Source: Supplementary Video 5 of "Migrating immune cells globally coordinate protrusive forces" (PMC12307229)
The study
The authors confine mouse immune cells, mainly dendritic cells, in collagen gels, microfabricated channels and under layers of agarose, and ask how the cells arrange their organelles and actin when space is tight. Under agarose, cells must lift a deformable gel to move; a higher agarose percentage gives a stiffer gel.

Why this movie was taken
Most of the work uses dendritic cells; this movie looks at a second immune cell type. The cells are primary T cells from the spleens of LifeAct-eGFP mice, activated with anti-CD3e and anti-CD28 and expanded in IL-2. LifeAct-eGFP reports actin, shown in inverted contrast (darker means more signal). Hoechst marks nuclei, in blue. Left panel: under 1% agarose. Right panel: under 4% agarose. The printed clock runs from 0 to 49 min; the frame interval for this movie is not stated. Scale bar 45 µm.

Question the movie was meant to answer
How is actin distributed in T cells confined under agarose, and do actin, cell shape or movement differ between the two agarose concentrations?

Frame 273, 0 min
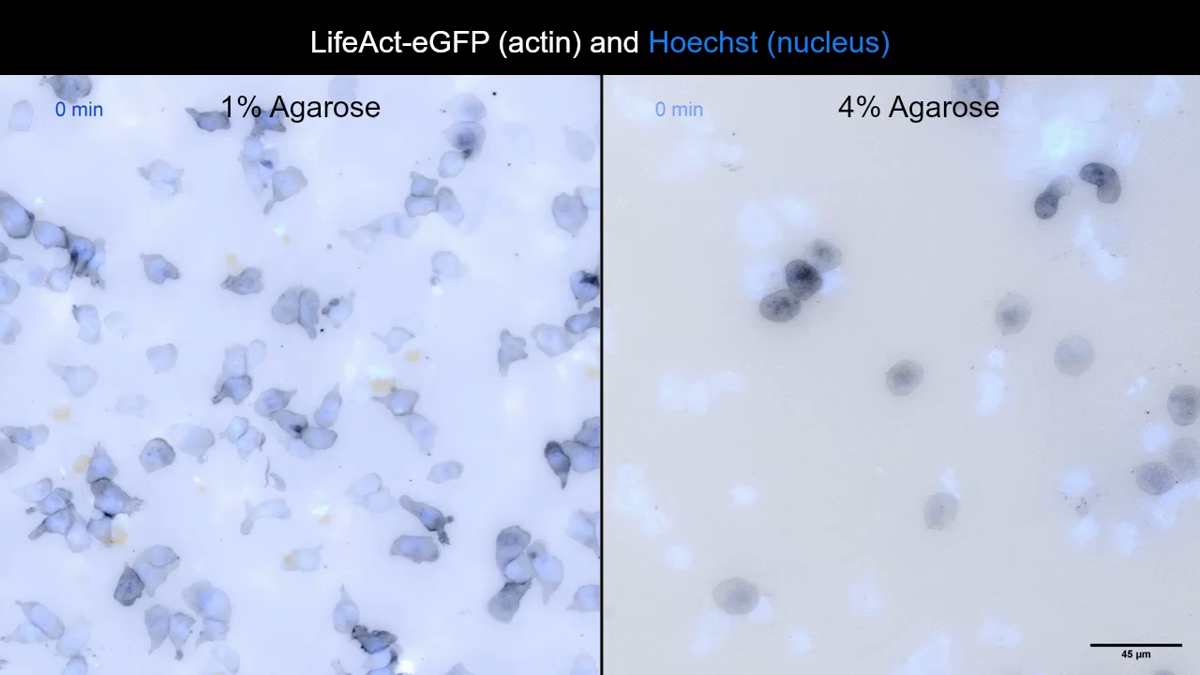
These are activated T cells, which crawl by amoeboid migration: actin polymerises at the front, myosin II contracts the cortex and rear, and the nucleus, the bulkiest organelle, must fit through whatever gap the cell has. Under agarose the cell must also hold up the gel to make room for itself. In other work, compressed T cells and dendritic cells build WASp-dependent actin patches in the cell body that push against the load, so the test here is whether a stiffer gel shifts actin away from the edge, and whether shape and movement change with it.

Under 1% agarose, most T cells are already polarised, with a broad body holding the nucleus and a tapered end that is probably a uropod. LifeAct outlines the cortex and is concentrated in many of these narrow ends and at some cell contacts. Under 4% agarose, the fewer LifeAct-positive cells are mostly rounded discs without tails, though one is bent like a kidney. Their signal spreads across the body, with darker mottling near the middle of several, which could be a central actin pool or simply greater cell thickness there. Blurred Hoechst patches lacking LifeAct are probably dead or out-of-focus cells. One frame cannot show who is moving.

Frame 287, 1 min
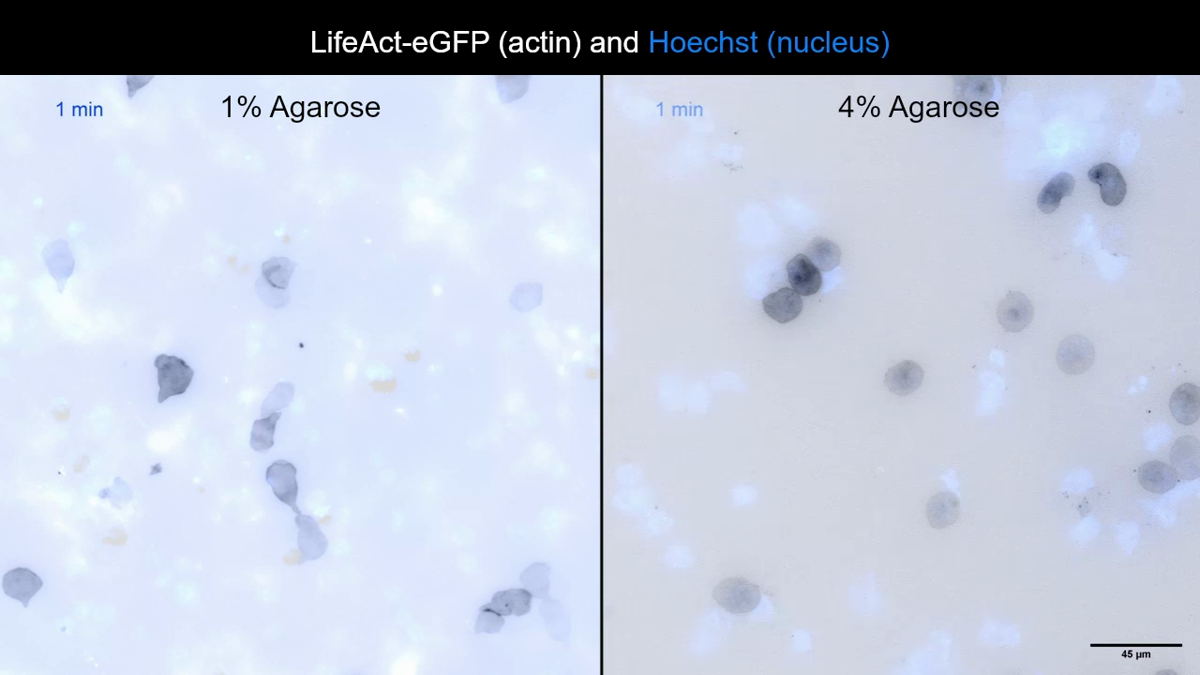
Under soft gel, the T cells crawl and keep reshaping: they shift by up to about a body length within a minute, bodies leading and tapered tails trailing, which supports the uropod reading. One group packs together, with LifeAct strengthening along its contacts. In the interval's last image most cells are suddenly missing, about 15 seconds after a full field, which is too abrupt to be migration or death. Fixed debris stays put while the whole cell population changes at once, so this single image probably belongs to another time point and says nothing about what the cells did.

Under stiff gel, the T cells barely travel but are not inert. The bent cell opens its bend slightly, while LifeAct gathers into a compact focus in one lobe and then shrinks, and its constricted neighbour becomes bean-shaped. Central spots in other cells change while their outlines hardly do, favouring a dynamic actin pool over thickness alone. These are probably load-bearing patches, though pushing is not measured here.

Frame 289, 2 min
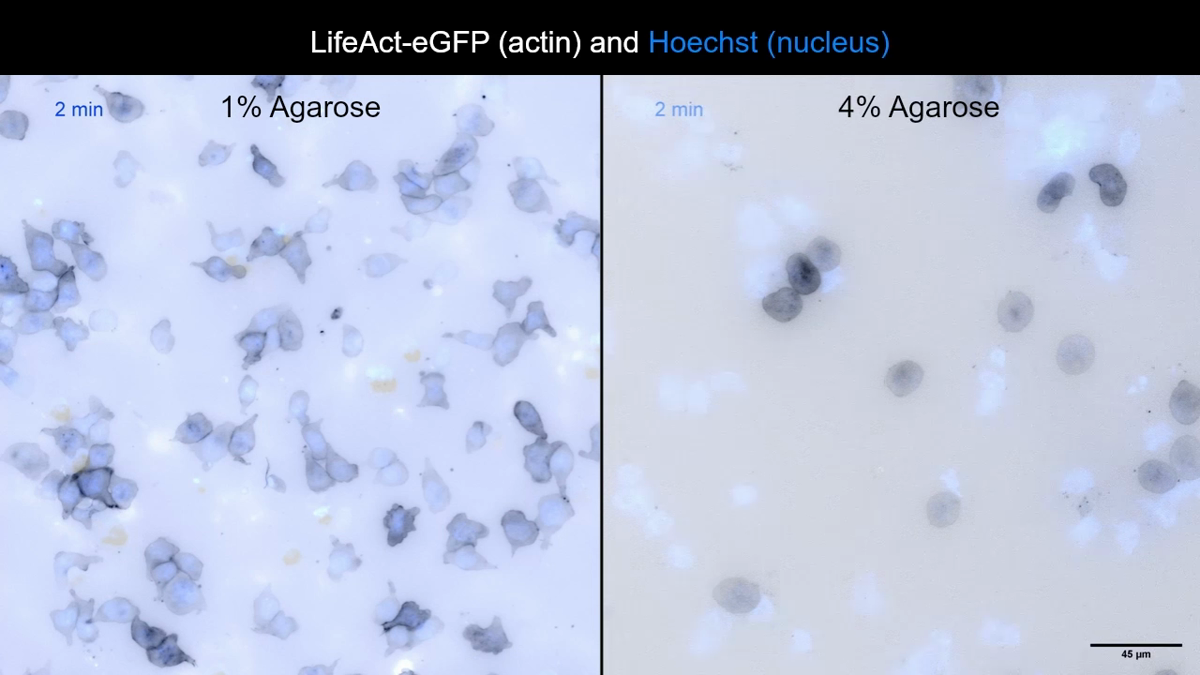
The soft-gel T cells are again a dense, strongly polarised population, and they are the same cells as before the sparse image: the groups, tailed cells and their positions continue from it with only the small shifts expected in half a minute. The sparse image was therefore a single misplaced one, and crawling was continuous. Hoechst-filled bodies carry pointed tails or ragged protrusions, and LifeAct is strongest along the cortex, in the narrow ends and where neighbours press together. A few cells also have small LifeAct puncta over the nucleus, so central actin is not exclusive to stiff gel.

Under 4% agarose, the T cells hold position and shape over these few seconds, while actin in one of them changes quickly. The kidney-shaped cell keeps its bend as its compact LifeAct focus fades, so such a patch can disperse within seconds without a matching change in outline. The middle cell of the trio keeps a dark central patch, so these pools do not rise and fall together.

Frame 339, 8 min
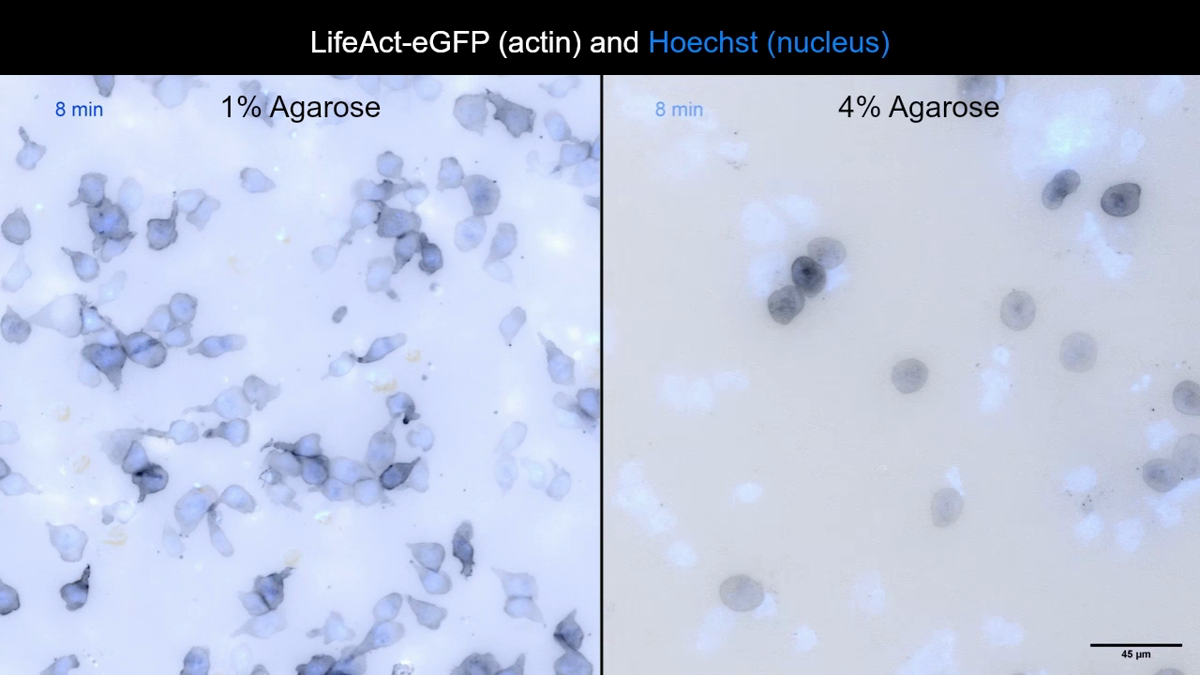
Under soft gel, the T cells sustain amoeboid crawling and keep exchanging neighbours: the compact group with strong contact actin at 2 min loosens within minutes, and by 8 min other cells have gathered into a chain. They shift by up to roughly a body length per minute, with nuclei in the broad bodies and narrow tails behind. LifeAct concentrates in some of these tails, probably in contractile uropods, and at contacts; a few bodies show brief central spots. Adhesion between activated T cells, or paths already opened in the gel, could explain the gathering.

Under stiff gel, most cells stay in place, their slight shift shared by the dead nuclei and so drift. The kidney-shaped cell is an exception: as it unbends by about 4 min its body shifts roughly 10 µm, and it then stays compact, ending with a small central LifeAct spot. The trio's middle cell holds a compact central focus until about 4 min, then spreads it into mottling as it rounds, leaving a broader dark zone by 8 min. Central actin therefore disperses over minutes, though rounding may also change thickness. Its bilobed neighbour stays constricted, so rounding is not universal.

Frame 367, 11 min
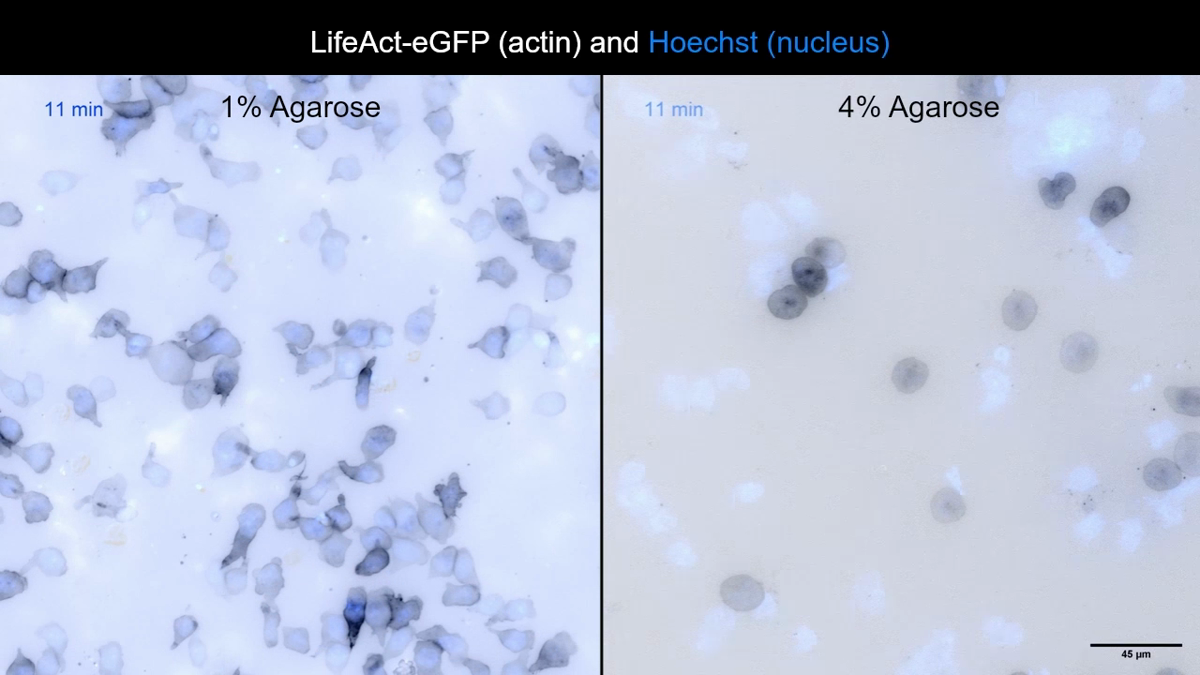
Under soft gel, the T cells keep crawling and their groups last only minutes. The chain bunches into a tight cluster by about 10 min, then splits and scatters by 11 min. Meanwhile other cells line up nose to tail in a second file, which also breaks up. This rapid turnover favours weak, reversible adhesion or shared paths over stable aggregation. Very intense LifeAct foci appear at a few narrow ends or contacts and are gone or dispersed soon after, consistent with brief contractile pulses, probably in uropods, though myosin is not labelled.

Under stiff gel, most cells hold position and the trio keeps its dark centres. Late in the interval, the formerly kidney-shaped cell pushes out a blunt lobe, elongates and shifts by about 6 µm, roughly a quarter of its length, still carrying a central LifeAct spot. Its bilobed neighbour shortens into a bean, and a cell at the field edge grows a tapered end. Nearby dead nuclei stay put, so this is not drift: these cells can shuffle without sustained migration.

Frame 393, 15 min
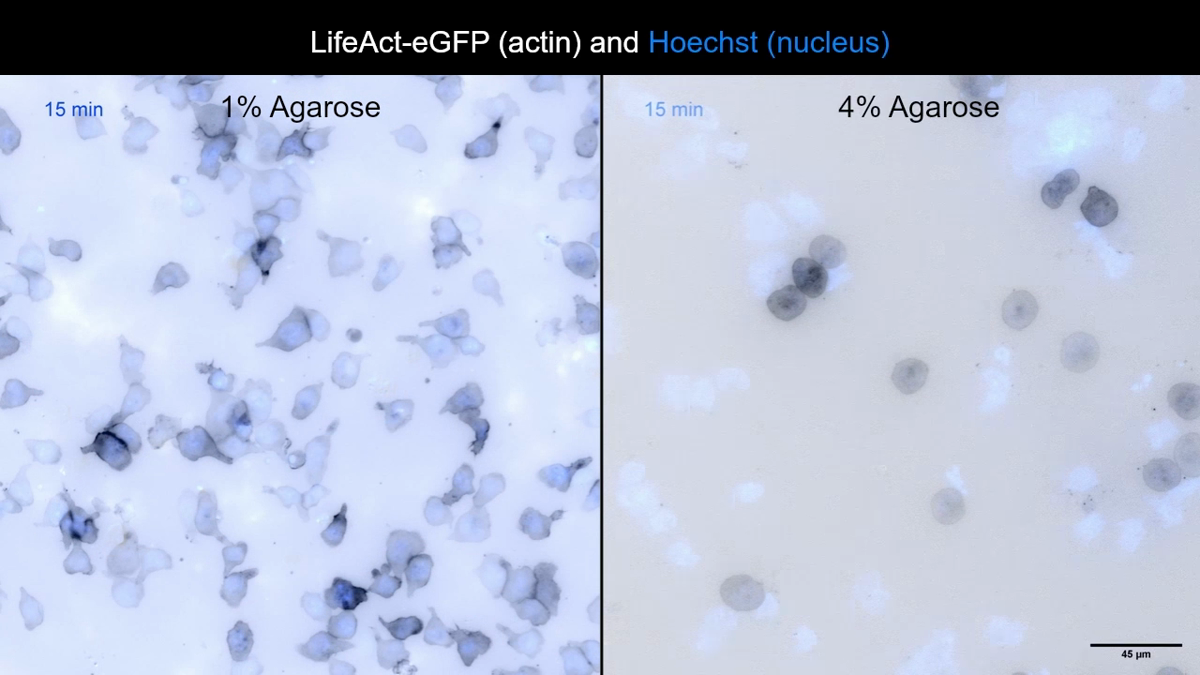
Under soft gel, the T cells keep crawling, and their contacts vary in lifetime. One closely apposed pair enters from the side and travels a few body lengths together over about three minutes, with a sharp LifeAct line at its interface throughout. Adhesion could keep the two joined, though the line may partly be two cortices added together. A second knot with intense LifeAct outlines tightens around 13 min and loosens by 15 min, leaving one strongly labelled cell. Not all strong foci are therefore brief pulses, as the last note suggested.

Under stiff gel, shape changes again reverse with little travel. The formerly kidney-shaped cell shortens from an oval into an angular, rounder body, keeping central LifeAct, while its bean-shaped neighbour stretches and becomes bilobed again. The cell at the field edge has withdrawn its taper. Most others remain round with central spots. Cortical force is probably being generated without becoming stable polarity, perhaps because the cells cannot lift the gel ahead of them.

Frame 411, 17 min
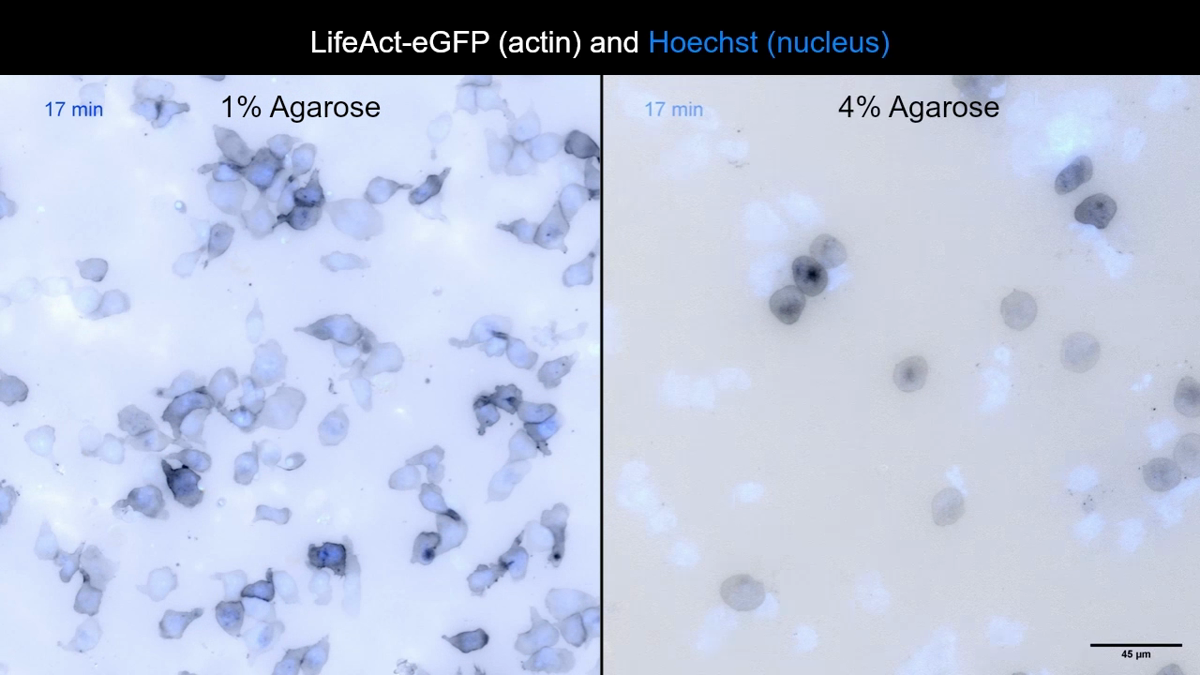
Under soft gel, the T cells keep crawling while neighbours converge: near the top, a loose group packs into a cluster of about ten, and central cells gather by 16 min, then open into an arc. Two strongly LifeAct-labelled cells stay intense throughout. One slides roughly two body lengths past its neighbours, with a tapered end trailing for part of the way; the other changes from elongated to triangular to blocky with little net travel. Their brightness probably partly reflects higher reporter expression, so differences between cells should not be read as actin activity alone.

Under stiff gel, the trio's middle cell condenses its central LifeAct into a compact, intense focus while its outline barely changes, favouring local actin assembly over thickening. A round cell elsewhere loses its central spot by 17 min, so these pools turn over independently. The formerly kidney-shaped cell briefly pushes out a blunt lobe at 16 min, with LifeAct gathered at its base, and then pulls it back. Its bilobed neighbour loses its notch, stays elongated as a smooth oval and shuffles about 9 µm, nearly half its length, again without sustained migration.

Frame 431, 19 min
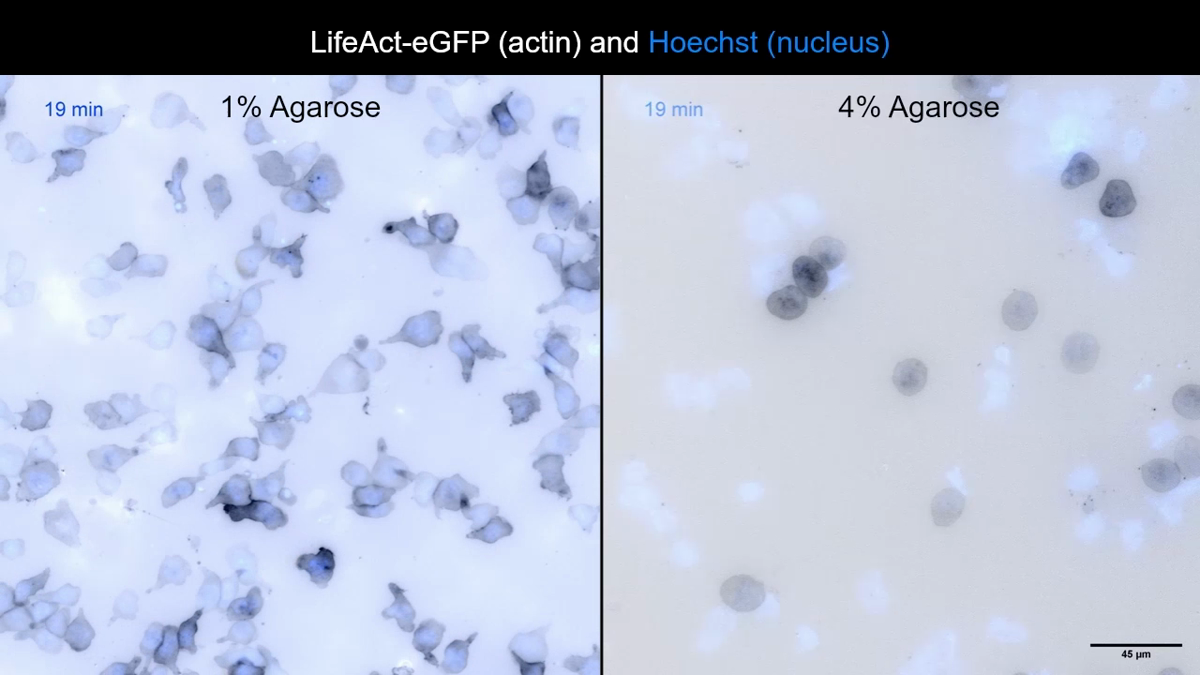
Under soft gel, the large cluster loosens and mostly scatters within two minutes, again favouring weak adhesion, while the cells keep their front-rear polarity. One cell crosses roughly two body lengths, losing its first tail and then forming another behind the leading body. Another leaves its neighbours with an intense LifeAct spot that settles at its trailing tip and travels with it for at least a minute, strong evidence for a uropod, probably contractile. One strongly labelled cell presses against a neighbour, and LifeAct becomes very intense near their contact, though overlapping cortices may add to this.

Under stiff gel, the compact focus in the trio's middle cell spreads into diffuse mottling with almost no change in outline, so this central actin probably turns over within minutes. One cell of the mobile pair shuffles roughly half a body length away from the other while dead nuclei stay put. Both round up without growing tails, so small displacement does not require the elongated polarity seen under soft gel.

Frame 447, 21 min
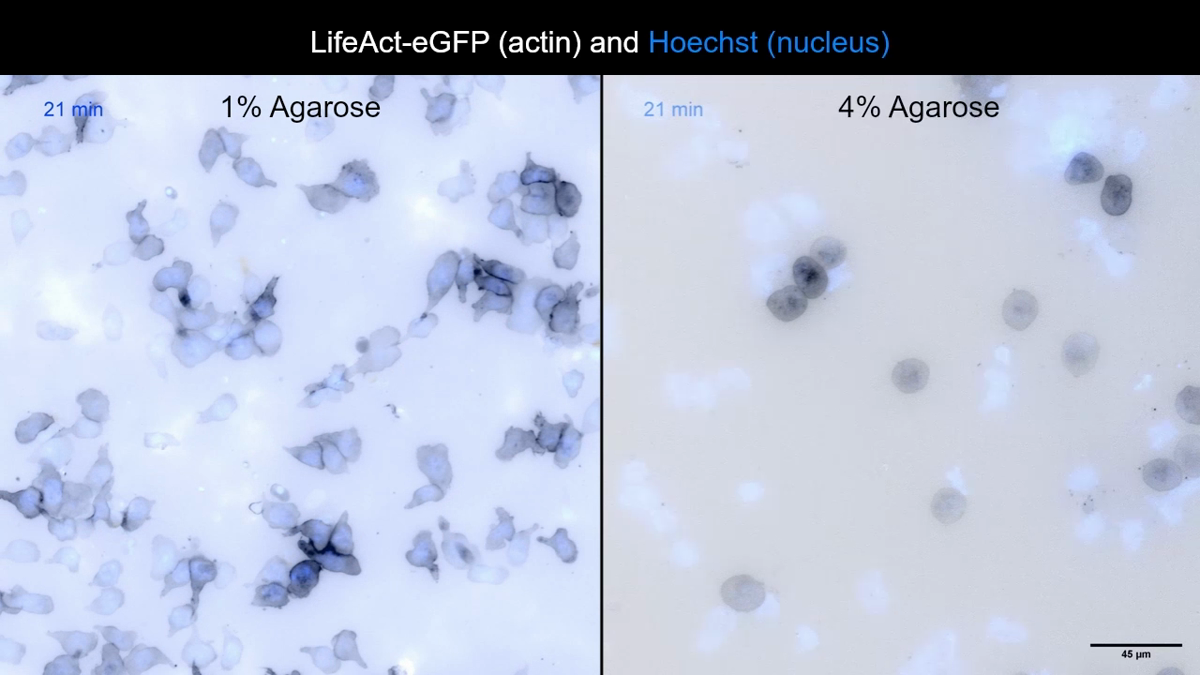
Under soft gel, the T cells converge into new groups while keeping front-rear polarity. Near the upper side, a teardrop-shaped cell and a ragged neighbour line up with tails trailing, and meet the cell that carried the trailing LifeAct spot. Its spot first loosens into a diffuse tail within about half a minute, then a compact focus forms again near the tail where the cells crowd together, and by 21 min intense LifeAct spreads along the contacts. The rear pool is thus dispersed and rebuilt rather than fixed, although the second focus may belong partly to the contact. Lower down, one strongly labelled cell slides from its neighbours toward the other, drawing out a LifeAct-rich tail that still touches the group. The two press together, then others crowd in. The tail probably resists detachment by adhesion and contracts, though adhesion is not measured and overlapping cortices may deepen the signal.

Under stiff gel, the trio's middle cell gathers its mottled LifeAct back into a compact central focus with little change in outline, directly supporting repeated local assembly. One cell of the mobile pair stretches from round to oval, but neither travels far, so central actin turnover continues without sustained migration.

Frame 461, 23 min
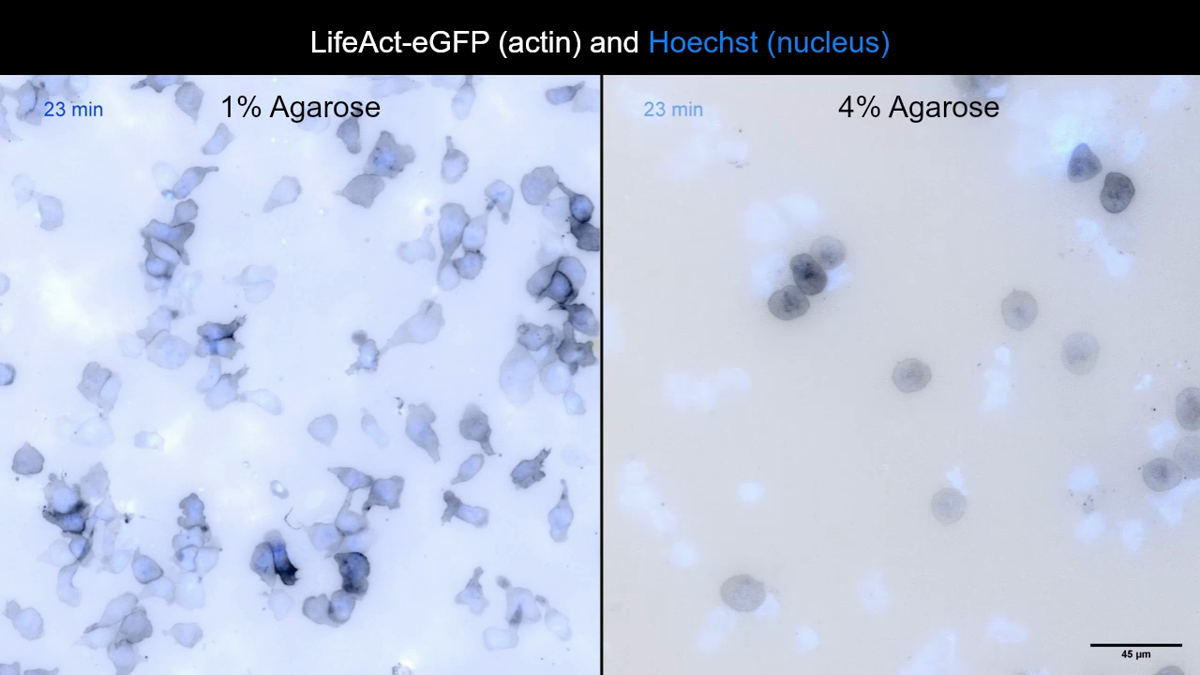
Under soft gel, the T cells mostly break contact and disperse, keeping front-rear polarity. The two strongly labelled cells part within about a minute and end a body length or so apart, so their close contact was brief. One stays intense with a dark, narrow end, while the other rounds against neighbours, briefly points a LifeAct-rich tip back toward its former partner, then elongates. LifeAct thus stays high at ends and edges after separation, so overlapping cortices cannot explain all of it. Farther up, several cells advance in a file, and a pale one lags and draws out into a teardrop with its tail toward the cell behind. A shared path or weak adhesion would explain both the alignment and the stretching.

Under stiff gel, the trio's middle cell again loosens its compact central focus into a broader patch with little outline change, consistent with another turnover cycle. One of the mobile pair goes from rounded to blunt-triangular and the other becomes more angular, but neither travels; the isolated cells stay round and almost unchanged.

